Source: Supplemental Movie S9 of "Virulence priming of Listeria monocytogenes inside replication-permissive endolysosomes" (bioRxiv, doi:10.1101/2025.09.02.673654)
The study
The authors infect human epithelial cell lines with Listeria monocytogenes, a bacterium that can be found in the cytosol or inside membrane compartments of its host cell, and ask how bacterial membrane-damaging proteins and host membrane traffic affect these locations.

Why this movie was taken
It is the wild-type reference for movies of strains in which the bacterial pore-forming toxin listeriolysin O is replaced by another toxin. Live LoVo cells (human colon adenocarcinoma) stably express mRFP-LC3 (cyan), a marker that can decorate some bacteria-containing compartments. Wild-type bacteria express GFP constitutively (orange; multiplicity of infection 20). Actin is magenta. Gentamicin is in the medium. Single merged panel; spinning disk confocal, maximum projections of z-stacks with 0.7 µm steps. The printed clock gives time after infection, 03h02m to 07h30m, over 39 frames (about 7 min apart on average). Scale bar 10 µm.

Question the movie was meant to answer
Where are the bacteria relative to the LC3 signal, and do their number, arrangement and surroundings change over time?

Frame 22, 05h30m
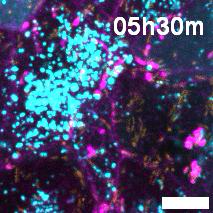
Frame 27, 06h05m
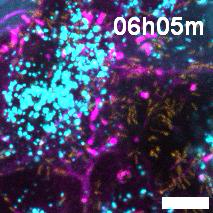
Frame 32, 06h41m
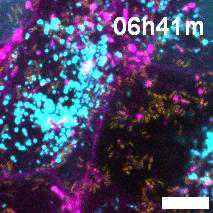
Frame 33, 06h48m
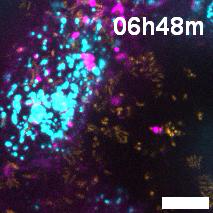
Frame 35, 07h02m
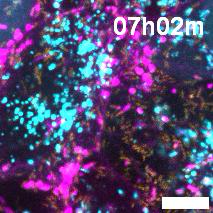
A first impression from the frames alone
Grape-like clusters of rounded actin bodies recur as short bursts over the cell with most bacteria. Seen: a cluster appears at 05h23m, two clusters elsewhere at 05h30m and a remnant at 05h37m. Similar compact groups return at 06h55m and as a chain at 07h09m, and the chain has changed by 07h16m. The GFP groups beside them stay mostly bare. The notes treat the clusters singly; the recurrence is what needs explaining. Inference: surface blebbing, possibly repair after plasma membrane damage by listeriolysin O from inside. Established: pore-forming toxins can trigger blebbing and membrane repair. Bursts of bacterial actin assembly remain possible, and the late depth shifts complicate comparison.

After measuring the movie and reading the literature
Brief clusters of actin balls in infected cells
In a few frames of a Listeria infection movie, bright rounded actin bodies about a micrometre wide sit together in small groups, but whether they vanish or move, whether they hold bacteria, and whether they are membrane blebs cannot be told from these movies.

What decides between the explanations could not be run: there is no uninfected, ActA-null or toxin-null movie, no membrane or calcium channel, and I did not track groups between frames.

Compact groups of rounded actin bodies are present over the right-hand neighbour in frames 21-23, 34, 36 and 37. Two of six sites measured are filled for one frame at unchanged depth. A third, filled from 05h16m to 05h37m, begins as one elongated actin rod like an actin-coated bacterium. A group leaving its site may have moved: successive positions are 13-14 micrometres apart.

Frames 33, 34, 36 and 37 were taken at another depth. Within that set the sites still fill and empty, so local turnover is real; but absence between 05h44m and 06h41m cannot be compared with presence later. Recurrence is therefore unproved. Nor is this specific to the cell with most bacteria: about 6 of 22 multi-lobed objects lie there, by a permissive detector that missed two of the named groups. Nine of 11 bodies tested have bacterial signal within 0.3 micrometre, no nearer than chance.

Similar groups occur in 2 of 5 other movies opened. In LS174T cells (S3) a four-lobed group of about 1.3-micrometre bodies is there in one frame only. The bacterial channel is cleaner in that movie, but the result is split: small samples in all four lobes are low, while by whole object one of two passes the bacterium threshold (30 against 25) and the other does not (14). Later S3 groups carry bacterial rods. In the main movie saturation makes the test blind.

Host actin structures (about 40%), actin on packed bacteria (35%) and mobile debris (20%) all remain open. Blebbing driven by listeriolysin is untested. A ring and chain in one field of the HLA strain is present at 03h02m with few bacteria nearby, which speaks against a need for listeriolysin if the structures are the same; but HLA also makes pores, and that chain persists rather than bursts.

The preprint passages read and Figures 3, 5, 6 and S1 do not report it; Figure 3E stops at 04h13m. The supplementary PDF was not opened as a file. The nearest paper opened reports listeriolysin damage to the host surface and actin change at protrusions that contain bacteria. What might be new is only the grouped, rounded form, and that is weakly supported. Next: the raw separate channels and z-planes, then ActA-null and uninfected cells at short intervals with a membrane marker.

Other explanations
1) ActA-driven actin on packed or end-on bacteria, about 35%. For: f21 gap contains orange; the (193,168) group begins as an actin rod at f20; one S3 f19 object passes the bacterium test; S3 f29-31 rods; paper shows quick actin recruitment after vacuole escape. Against: second S3 f19 object negative; lobes round. S9 cannot decide: green in known actin rods (mean 50-61) is not above that in clusters (45-85).
2) Mobile debris, apoptotic fragments or loose groups moving over the monolayer, about 20%. For: f21 to f22 and S3 f28 to f30 allow relocation by about 13-14 um between frames; cells come loose in S6. Against: S11 chain stays for many frames; f20-23 site stays put. Not tracked.
3) Depth change: explains why f34-37 look isolated and why the series is broken, but not the same-depth turnover. 
4) Codec or display artefact making the bodies: under 3%; also in 500-px S3. Remaining few per cent: other.

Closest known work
Nearest opened, by passages: PMC13247217: in Listeria-infected HeLa cells LLO perforates the plasma membrane, calcium enters, spectrin is cleaved and actin at bacteria-containing protrusions changes; it scores actin clouds, comet tails and protrusions. Same: toxin from inside affecting cortical actin. Differs: single bacteria-associated structures. PMC12421892 (passages): protrusion dynamics with LLO and phospholipases. PMC6215411 (passages): repair after purified LLO added outside; discusses microvesicle shedding. Openings only, not opened: PMC9592583 and PMC6586354, PMC9938277: blebbing with other pore-forming toxins. PMC4151619 could not be opened. Left as possibly new: only compact multi-lobed actin groups of about 1.3-um bodies; if they are actin on packed bacteria, little is new.

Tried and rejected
Green inside S9 bodies as a bacterium test: fails on known actin rods. Nearness to bacteria: no excess over random, weak test. Lobe detector for rates: permissive in S11, misses f34 and f36. First-draft claim that three of four S3 f19 bodies lack bacteria: withdrawn, one whole object reaches 30. First-draft claim that all late on-off timing is confounded by depth: withdrawn for same-depth frames. Not done: tracking groups between frames; rate against bacterial load; a negative control for the green threshold.

